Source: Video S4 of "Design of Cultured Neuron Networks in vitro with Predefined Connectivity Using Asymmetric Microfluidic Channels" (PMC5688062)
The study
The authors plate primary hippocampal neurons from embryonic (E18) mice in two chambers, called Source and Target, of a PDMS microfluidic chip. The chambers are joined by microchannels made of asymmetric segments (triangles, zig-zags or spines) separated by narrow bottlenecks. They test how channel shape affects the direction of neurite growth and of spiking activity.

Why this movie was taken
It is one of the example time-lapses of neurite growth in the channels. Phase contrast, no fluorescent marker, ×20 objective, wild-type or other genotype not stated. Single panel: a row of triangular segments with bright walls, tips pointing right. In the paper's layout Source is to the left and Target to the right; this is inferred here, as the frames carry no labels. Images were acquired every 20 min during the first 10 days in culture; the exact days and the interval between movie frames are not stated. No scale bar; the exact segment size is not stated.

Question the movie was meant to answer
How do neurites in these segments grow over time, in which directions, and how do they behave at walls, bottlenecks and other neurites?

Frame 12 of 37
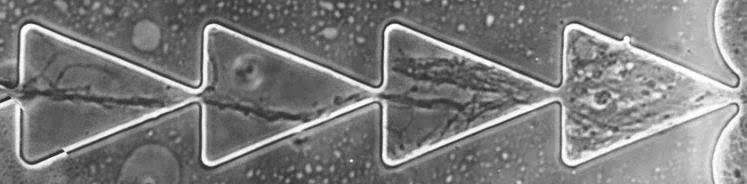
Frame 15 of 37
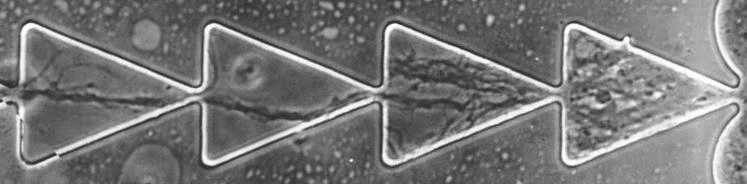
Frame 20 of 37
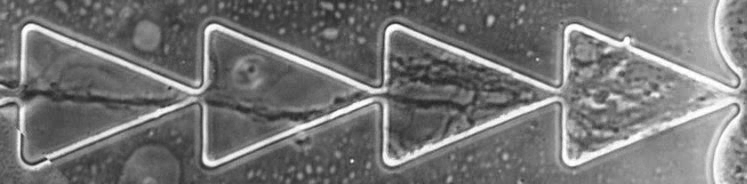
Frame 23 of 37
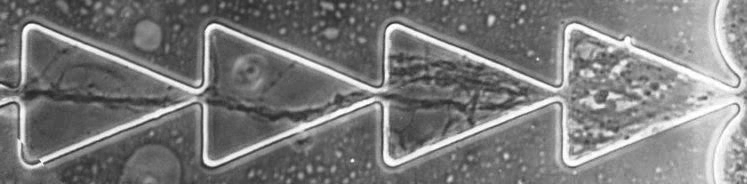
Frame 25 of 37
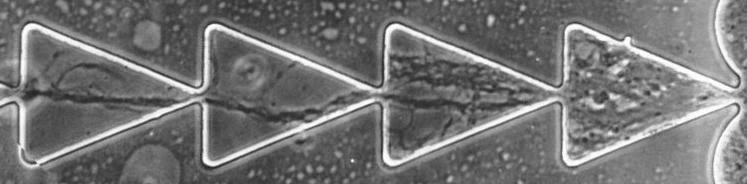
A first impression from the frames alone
Possible sequential invasion of the cable from the Target side. Seen: a strand links the brush to the base mouth around frames 9-16. Dark swellings then appear on the cable just beyond that bottleneck (about frames 11-13), and the tip-side cable becomes thicker. Around frames 27-28 a lower strand with a blunt, then forked, end appears further toward Source, and it lies close to the entrance by about frames 30-32. The order and positions fit one slow backward invasion, rather than unrelated swellings, branches and splits. Inference: after the base wall stops the broad front, a few neurites may use the opposing cable as a track through the gate. No single end is followed throughout, and unzippering would also move a free end.

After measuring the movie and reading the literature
Target nerve fibres creep back along incoming cable
In one channel, a nerve fibre from the "wrong" side of a one-way channel appears to slip through a narrow gate and grow back along the incoming cable, which the authors filmed on purpose and marked with an arrow in their own figure.

Two limits come first. No neurite is labelled, so origin cannot be tested here. And the kymograph that the first reader asked for does not show one diagonal trace from gate to fork: the swelling just past the bottleneck stays put for about 20 frames, and the bins next to the gate widen for good only at frame 27, after bins further toward Source. Only three middle bins are ordered toward Source (frames 14, 18, 24), and the early dark blob hides x=245-275.

What is seen, in one channel, is this. The Target brush spreads toward the base wall, and by about frames 7-9 an oblique strand joins it to the cable at the base mouth. Swellings appear just beyond the bottleneck at about frames 11-14, and the tip-side cable thickens, although two width measures disagree on when (about frame 18 or 27). From frame 26 a blunt, then forked, lower end moves toward Source, from x about 258 to about 225 in five frames. The cable behind it nearly doubles in dark width and shows two ridges instead of one, while a control strip does not gain width.

Backward growth along the cable remains the best reading (0.75), probably by several ends; a single neurite for all steps is unlikely (0.15). Plain unzippering of existing shafts (PMC5478281) would not readily give a free end and added width, but is not excluded; nor is a Source branch that turned back. Fig. 3E panel 1 shows the Source cable in place before the two fronts met.

Of four other movies, S6 shows a free end emerging past a gate beside a Source neurite, S3 shows a late weak case, and S1 is unresolved. S3 and S5 also test whether a cable is needed. In S3 the gate stays unpassed until a Source neurite is near. In S5 a neurite passes an empty gate along the wall at about frames 156-164. So the inference that Target neurites need the opposing cable as a track fails as a rule; whether it helps is untested.

The event is in the source paper. The legend of this movie states it, Fig. 3E puts a red arrow at the lower strand end, apparently the frame-28 fork, and Fig. 4A measures maximum backward growth in 138 channels. Fig. 3F reports passage along the boundary. Nothing biologically new remains beyond a step order seen once.

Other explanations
Wall following without use of the cable: 0.4 as the route through the gate (compatible with backward growth); S5 does this with no cable, and the cable here runs along the same wall.
Unzippering of the Source cable: 0.12. Shafts zip and unzip without growth cones (PMC5478281), and one ridge becomes two. Against: a free forked end and extra dark width; flattening could add apparent width.
Turned-back Source collateral or later Source neurite: 0.1; cannot be excluded without labels (180-degree turns in S9, S10 legends).
Focus or contrast artefact: under 0.03; the end moves in order over frames 26-31 before the late defocus.
Swelling as an anchored varicosity or branch unrelated to the later end: 0.6, raised because it does not move.

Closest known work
Nearest: PMC5688062 (source; main growth passages, Figs 1-5 and both supplements opened): same event, same channel, arrowed and measured over 138 channels. Left over: only the frame-by-frame order in one channel, which is itself not a continuous trace. PMC5478281 (passages opened): axon-shaft zippering in mouse olfactory explants, and the usual view that growth cones latch on to and move along neighbouring axons; different cells, no gates. PMC10146337 (passages opened): later chip of the same group; burst propagation Target to Source 0.7 +/- 0.96 %; nothing on backward growth in the passages read. PMC13174506, PMC11497309, PMC8900719, PMC10213452: abstracts in search only.

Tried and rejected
Fixed-path and lowest-edge kymographs: shading and focus dominate; not used. Upper-edge bump height: saturated at 20 px; not used. Adaptive-width kymograph: used, and it went against one continuous trace; its x=245-275 bins fall from a high early baseline. The a check and a check widths disagree on when the tip-side cable thickens (about frame 18 versus 27). Control strip in triangle 1: 5.7-10.1 px before and 4.6-8.6 px after frame 27, so no global darkening. The x=222-240 window in a check is too noisy to order. Cable as obligatory bridge: rejected by S5. Frame interval not verified: Methods say 20 min; Fig. 3E hour labels could not be matched exactly.

